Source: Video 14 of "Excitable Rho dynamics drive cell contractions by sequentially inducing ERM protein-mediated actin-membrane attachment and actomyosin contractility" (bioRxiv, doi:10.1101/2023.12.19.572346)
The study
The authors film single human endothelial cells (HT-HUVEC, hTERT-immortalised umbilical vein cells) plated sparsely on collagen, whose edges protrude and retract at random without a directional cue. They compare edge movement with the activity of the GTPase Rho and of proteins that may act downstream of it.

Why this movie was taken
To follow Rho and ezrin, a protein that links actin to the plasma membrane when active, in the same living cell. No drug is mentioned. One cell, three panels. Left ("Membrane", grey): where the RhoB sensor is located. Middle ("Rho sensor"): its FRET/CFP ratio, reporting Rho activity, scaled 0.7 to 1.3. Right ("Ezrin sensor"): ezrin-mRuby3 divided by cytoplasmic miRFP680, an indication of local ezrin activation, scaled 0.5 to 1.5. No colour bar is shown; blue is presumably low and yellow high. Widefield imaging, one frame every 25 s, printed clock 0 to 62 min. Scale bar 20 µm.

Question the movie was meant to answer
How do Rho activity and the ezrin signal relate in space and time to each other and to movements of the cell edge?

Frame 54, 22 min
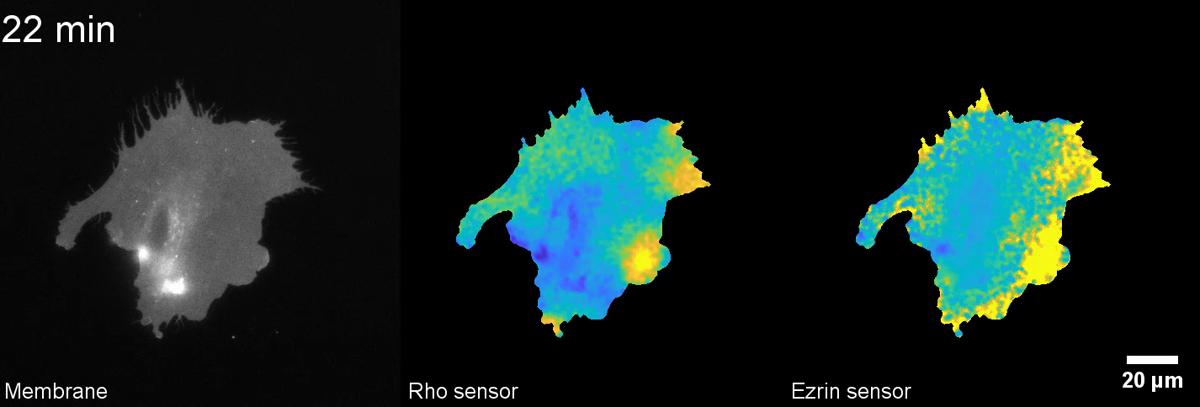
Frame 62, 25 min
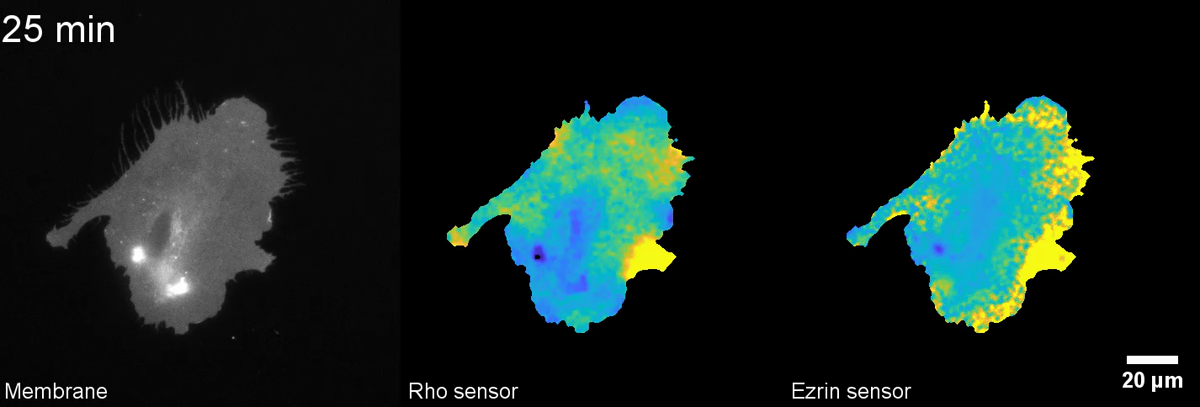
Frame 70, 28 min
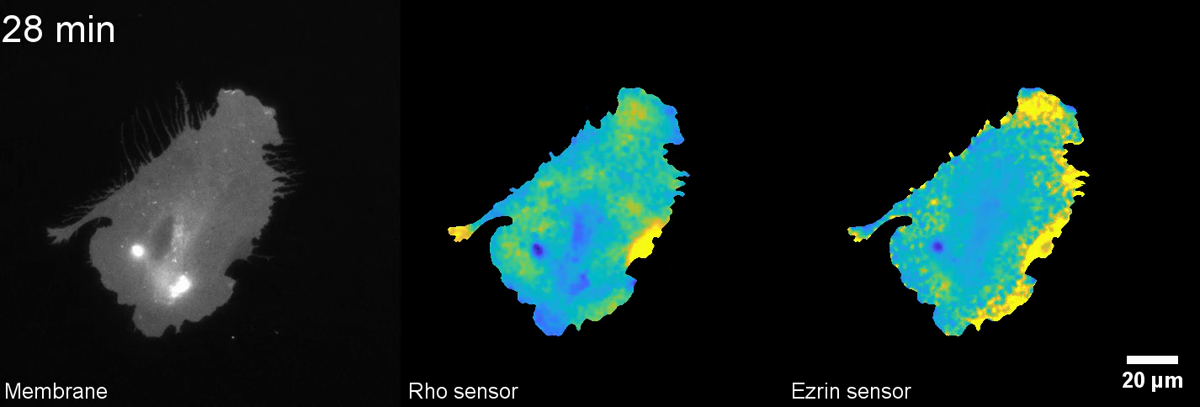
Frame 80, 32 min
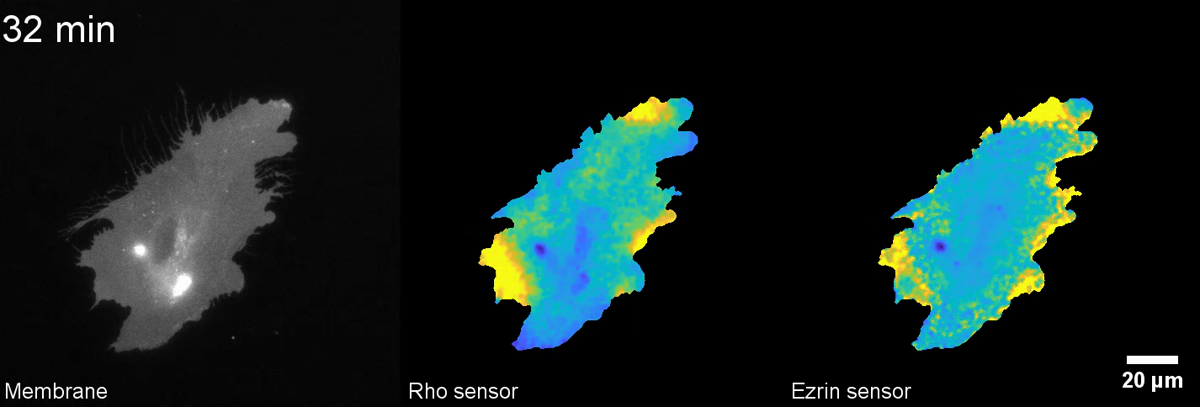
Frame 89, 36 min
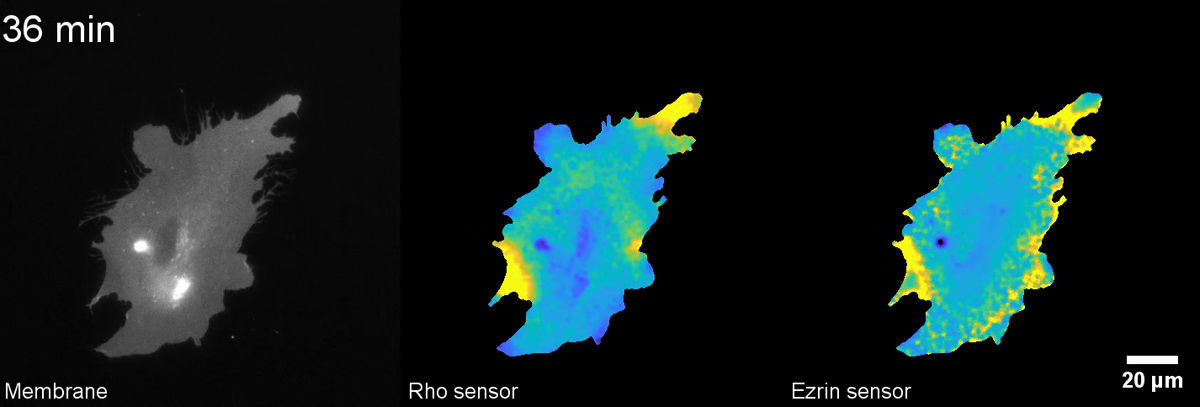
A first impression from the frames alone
Rho pulses start inside the lamella and move outward to an edge that may still be advancing. Seen in frames: in four separate protrusions Rho first rises as a diffuse patch several µm behind a low-Rho rim, condenses, and only then reaches the margin. In the notch protrusion a low-Rho cap sits outside an intense focus at frames 54-56 and is overrun by frame 60. In the lobe beside the nucleus the patch is central at frames 135-137 and marginal by 145-150. The notes describe each case singly; the recurrence suggests one rule. Inference: the signal that ends protrusion may arise in the lamella, for example from older adhesions, microtubule-released GEF-H1 or actomyosin feedback, and the rim may be refractory while Rac is high. Average edge-based timing would miss this early phase.

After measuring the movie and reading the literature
Rho spreads outward before the edge retracts
In all four protrusions checked in one cell, a burst of the signalling protein Rho began 5-11 µm behind an edge that was still advancing and then spread to the edge, which pulled back or stalled; the authors had already described this outward spread in their paper.

What could not be tested comes first. The proposed origins (older adhesions, GEF-H1, actomyosin feedback, high Rac at the rim) have no reporter in this movie, and raw ratios are unavailable: the display is clipped at 1.3. A second type of Rho sensor agreed only in part.

What is seen is as the first reader described. In 4 of 4 protrusions of one cell, Rho rises as a diffuse patch in the lamella behind a low-Rho rim and later fills the margin. In laboratory coordinates the first sustained rise (1.05) lies 7.8, 8.2, 5.1 and 11.4 µm behind an edge still advancing at 1.2-1.6 µm/min. The front reaches the margin 2.1-4.6 min later, having moved 12.5, 9.8, 6.3 and 18.0 µm while the edge advanced 5.9, 3.1, 2.4 and 7.8 µm. Retreat onto a stationary patch cannot explain this. By the time Rho is strong (1.20) the edge had stalled or slightly retreated in 3 of 4. The front corner is weakest, and in the notch the focus stood nearly still before the cap filled within about two frames.

Among 11 rim pulses found automatically in this cell, the 6-8 µm band rose first in 10, median 0.83 min.

Elsewhere the result is mixed. Video 7, the paper's example, shows it clearly in one lobe: the edge advances about 7.6 µm from frame 40 to 53 while the front catches up. Video 4 (7 of 10) and DORA-RhoA (9 of 11) lean the same way without significance. RhoA2G pulses go the other way (0 of 4), although its whole-cell correlation gives a 31 s interior lead. The paper reports geometric bias in both RhoA probes. Rac shows no clear lag. Event alignment gave mixed order in Videos 4 and 6.

The best reading is a pulse that starts inside and enters the rim as protrusion stalls. Excitable spread and release of rim inhibition are not separated.

It is not new. The paper says Rho "propagated from the cell interior towards the cell edge before retraction onset", shows it in Fig. 3b, and Fig. 5d appears to show the same side-arm lobe. The published version repeats the statement. Only depth and delay in four protrusions are added, and Supplementary Fig. 2c, with nearly coincident depth curves, speaks against a general lag.

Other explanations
1. Rim retreating onto a stationary patch. Against: at 1.05 the edge advanced 2.4-7.8 µm during the interval in 4 of 4. For: at 1.20 a small retreat (0.4-1.2 µm) helps in 3 of 4, but the front moved 4.3 µm. 0.03.
2. Rho rises everywhere together and a lower rim baseline mimics spread. For: rim begins near 0.85-0.9; in Supplementary Fig. 2c curves for different window depths nearly coincide in one event. Against: own-scale half-rise is earlier inside in 10 of 11. A contributor, 0.25; clipping makes this hard to settle.
3. Broad activation with inhibition at the rim that is then released. Fits the notch. Not excluded, 0.4 (overlaps with the preferred reading, as both start inside).
4. Sensor or thickness artefact. For: RhoA2G reversed in 0 of 4 pulses; ratio-localisation bias in RhoA probes. Against: RhoB sensor is least biased (example r = -0.19) and the dead sensor barely responds to drugs; the published version says a localisation probe closely matches. 0.1.

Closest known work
Nearest: the published version of this preprint, PMC11378911 (passages opened). Same: the statement that Rho propagates from interior to edge before retraction. Left as new: only onset depth and delay for 4 protrusions in 1 cell.
PMC10724141 (passages opened): Rac follows protrusion and Rho follows in retraction; optogenetic Rac activates Rho homogeneously at the membrane, and Arhgef11 is recruited first centrally. Differs: other cells, no outward pulse described in the passages read.
PMC7380942 (passages opened): RhoA kymograph with a low-RhoA dark zone and waves from front to rear. Differs: direction.
PMC4766498 (passages opened): broad lamellar RhoA zone in fibroblasts, RhoA active in retraction. Differs: no outward pulse in the passages read.
Not opened: PMC7710677 (GEF-H1 amplification of Rho contraction pulses) and PMC8942371 (high RhoA-GTP precedes retraction).

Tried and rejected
Automatic protrusion-to-retraction alignment: few events and mixed order. Rim versus 4-6 µm at half-rise: Video 4, rim later in 2, earlier in 2 of 5; DORA-RhoA, later in 4 of 4; RhoA2G, later in 1, earlier in 3 of 4. Main-movie values were cut off in the output and not recovered. Whole-cell cross-correlation, 6-8 µm lead over rim: Video 4 25 s [17,34]; RhoA2G 31 s [3,59], which disagrees with its own pulse timing; DORA-RhoA 24 s [-20,119], not distinct from zero; Rac 5 s [-1,11], not distinct from zero. At 2-4 µm only the main movie shows a lead above zero. Video 7 lags in a check are discarded (wrong scale, 19 windows); a check replaces them. A check stopped after the main movie and was repeated in a check. An apparent early interior ezrin signal was not measured. A check is empty. The paper was opened before the other movies were measured, so the Video 7 check is not blind.

